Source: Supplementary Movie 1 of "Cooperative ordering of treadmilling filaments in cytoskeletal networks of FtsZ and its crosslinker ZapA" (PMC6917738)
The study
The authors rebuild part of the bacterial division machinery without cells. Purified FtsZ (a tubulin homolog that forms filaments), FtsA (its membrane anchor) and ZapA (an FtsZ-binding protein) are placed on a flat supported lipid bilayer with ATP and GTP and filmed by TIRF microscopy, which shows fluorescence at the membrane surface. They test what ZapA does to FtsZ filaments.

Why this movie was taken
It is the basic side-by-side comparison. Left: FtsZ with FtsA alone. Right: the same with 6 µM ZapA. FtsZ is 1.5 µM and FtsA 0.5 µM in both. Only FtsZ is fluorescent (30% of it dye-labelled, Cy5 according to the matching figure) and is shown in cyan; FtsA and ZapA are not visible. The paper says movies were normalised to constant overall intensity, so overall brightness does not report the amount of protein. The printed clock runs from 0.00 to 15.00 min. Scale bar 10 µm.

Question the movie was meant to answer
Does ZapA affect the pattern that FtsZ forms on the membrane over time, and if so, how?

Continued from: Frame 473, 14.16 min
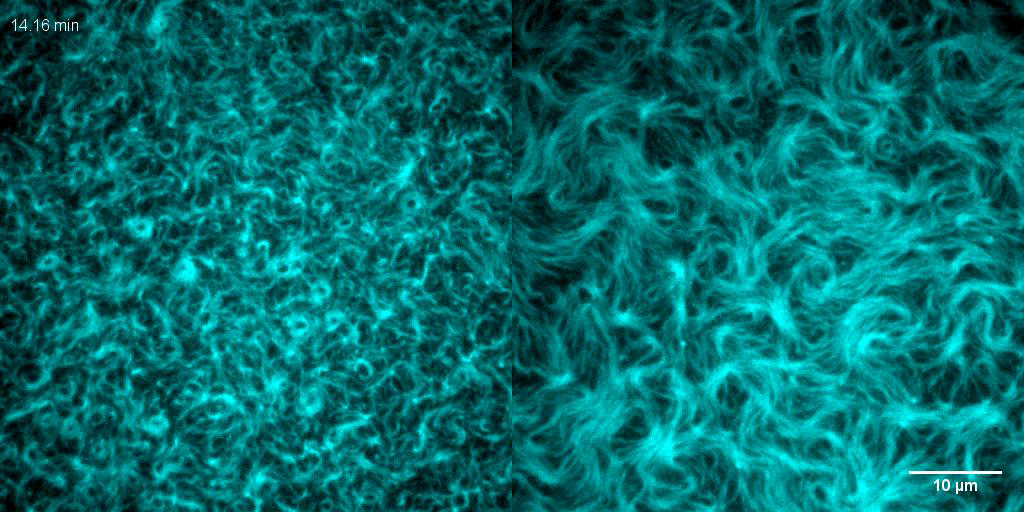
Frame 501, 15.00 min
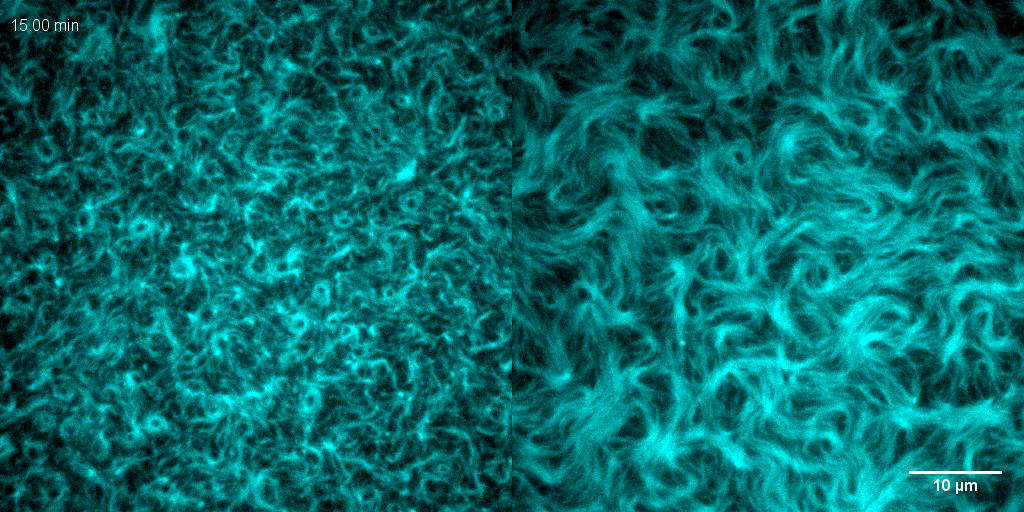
With FtsA alone, FtsZ keeps winding and unwinding compact structures to the end. Two dense patches open up: one left of centre shows a small opening with a strand hooking off it by about 14.85 min, and another near the lower left shows a clear ring by about 14.5 min. Some dense patches are therefore probably tightly wound rings rather than passing convergences of filaments. The layered ring below centre and a ring right of centre persist, while strands beside the layered ring form a shallow arc about 10 µm long by 15.00 min.

With ZapA, FtsZ largely preserves its mesh: the narrowed ring, lower-left fan and lower-right swirl keep their places. The wedge thins, the hook loosens, and the arch below the wedge partly regains its link to the swirl by 15.00 min, so the loss of a link can be locally reversed. Overall, ZapA probably bridges filaments reversibly, making FtsZ's pattern coarser, straighter and longer-lived while it remains remodellable. Alignment stays regional, and subunit treadmilling speed cannot be read from these bundles.

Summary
FtsZ forms GTP-dependent polar filaments that FtsA holds on the bilayer. In other work these filaments treadmill, and ZapA tetramers can bridge them. At 0.00 min both membranes carry disordered networks, with somewhat longer arcs where ZapA is present.

With FtsA alone, FtsZ stays a fine tangle of short, curved strands to 15.00 min. Half of the pattern's correlation with itself is lost in about 40–55 s throughout, and the number of rings stays about constant. Some rings of one to a few micrometres last for minutes, and one small ring holds its spot for about 12 min. Bundles of 7–10 µm and star-shaped convergences appear and are usually lost again.

With ZapA, FtsZ joins into a mesh of bundles by about 3 min, including paths of 10–20 µm. By 7.32 min neighbouring strands pack into locally parallel sheaves and loops, and by 11.04–15.00 min into broad bands and nested swirls. The pattern also becomes longer-lived: its half-time rises from about 1 min at the start to about 2 min by 2–4 min, and exceeds 4 min after about 8.5 min. Individual cables and links still fray and re-form, so ZapA bridges are probably reversible.

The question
Yes: ZapA changes FtsZ from a fine, fast-changing tangle into a coarser, straighter, longer-lived network with regional alignment. The difference is modest at 0.00 min and plain by 3.06 min. Alignment between strands a micrometre apart levels off by about 7 min at roughly twice the FtsA-only value, while the pattern keeps coarsening and slowing to the end. There is almost no shared direction beyond about 4 µm.

It answers how only partly. ZapA is unseen here, one field per condition gives no replication, and normalised intensity hides any change in FtsZ amount. In the paper's other movies, labelled ZapA lies along the FtsZ bundles, and bleached FtsZ regains half its signal relative to its surroundings in about 8 s with or without ZapA. The slow mesh is therefore probably built from quickly exchanging subunits. Later work reports that ZapA leaves treadmilling speed unchanged and that single ZapA tetramers stay on filaments for seconds or less (PMC12216130), which fits reversible bridging. Treadmilling alone can also align FtsZ by dissolving misaligned filaments (PMC11473364), so bridging need not do all the ordering.

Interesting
1. With ZapA, FtsZ keeps certain swirls and rings in place for minutes while nearby links change. They could be topological defects that trap curved, aligned filaments. Their persistence is clear; the mechanism is a guess. Mapping strand orientation and defect lifetimes, and bleaching a swirl to measure subunit exchange, would test it.

2. With FtsA alone, FtsZ keeps one ring about a micrometre wide within a few tenths of a micrometre of one spot from about half a minute to past 12 min, although the tangle around it is replaced many times over. Other rings grow layered walls or open out of dense patches. Filaments may join existing circular tracks, or a membrane feature may hold the ring. I am confident of the longevity, not of the cause. Sparse single-molecule labelling, with lipid and FtsA imaged together, would separate these.

3. With FtsA alone, FtsZ stars and wedges interchange. The central star shifted about 3 µm as it became a wedge, and a star then stood on the wedge's spot at about 8.1 min. This could mean brief local pinning or chance convergence; I am unsure. Comparing recurrence with a random-placement model would help.

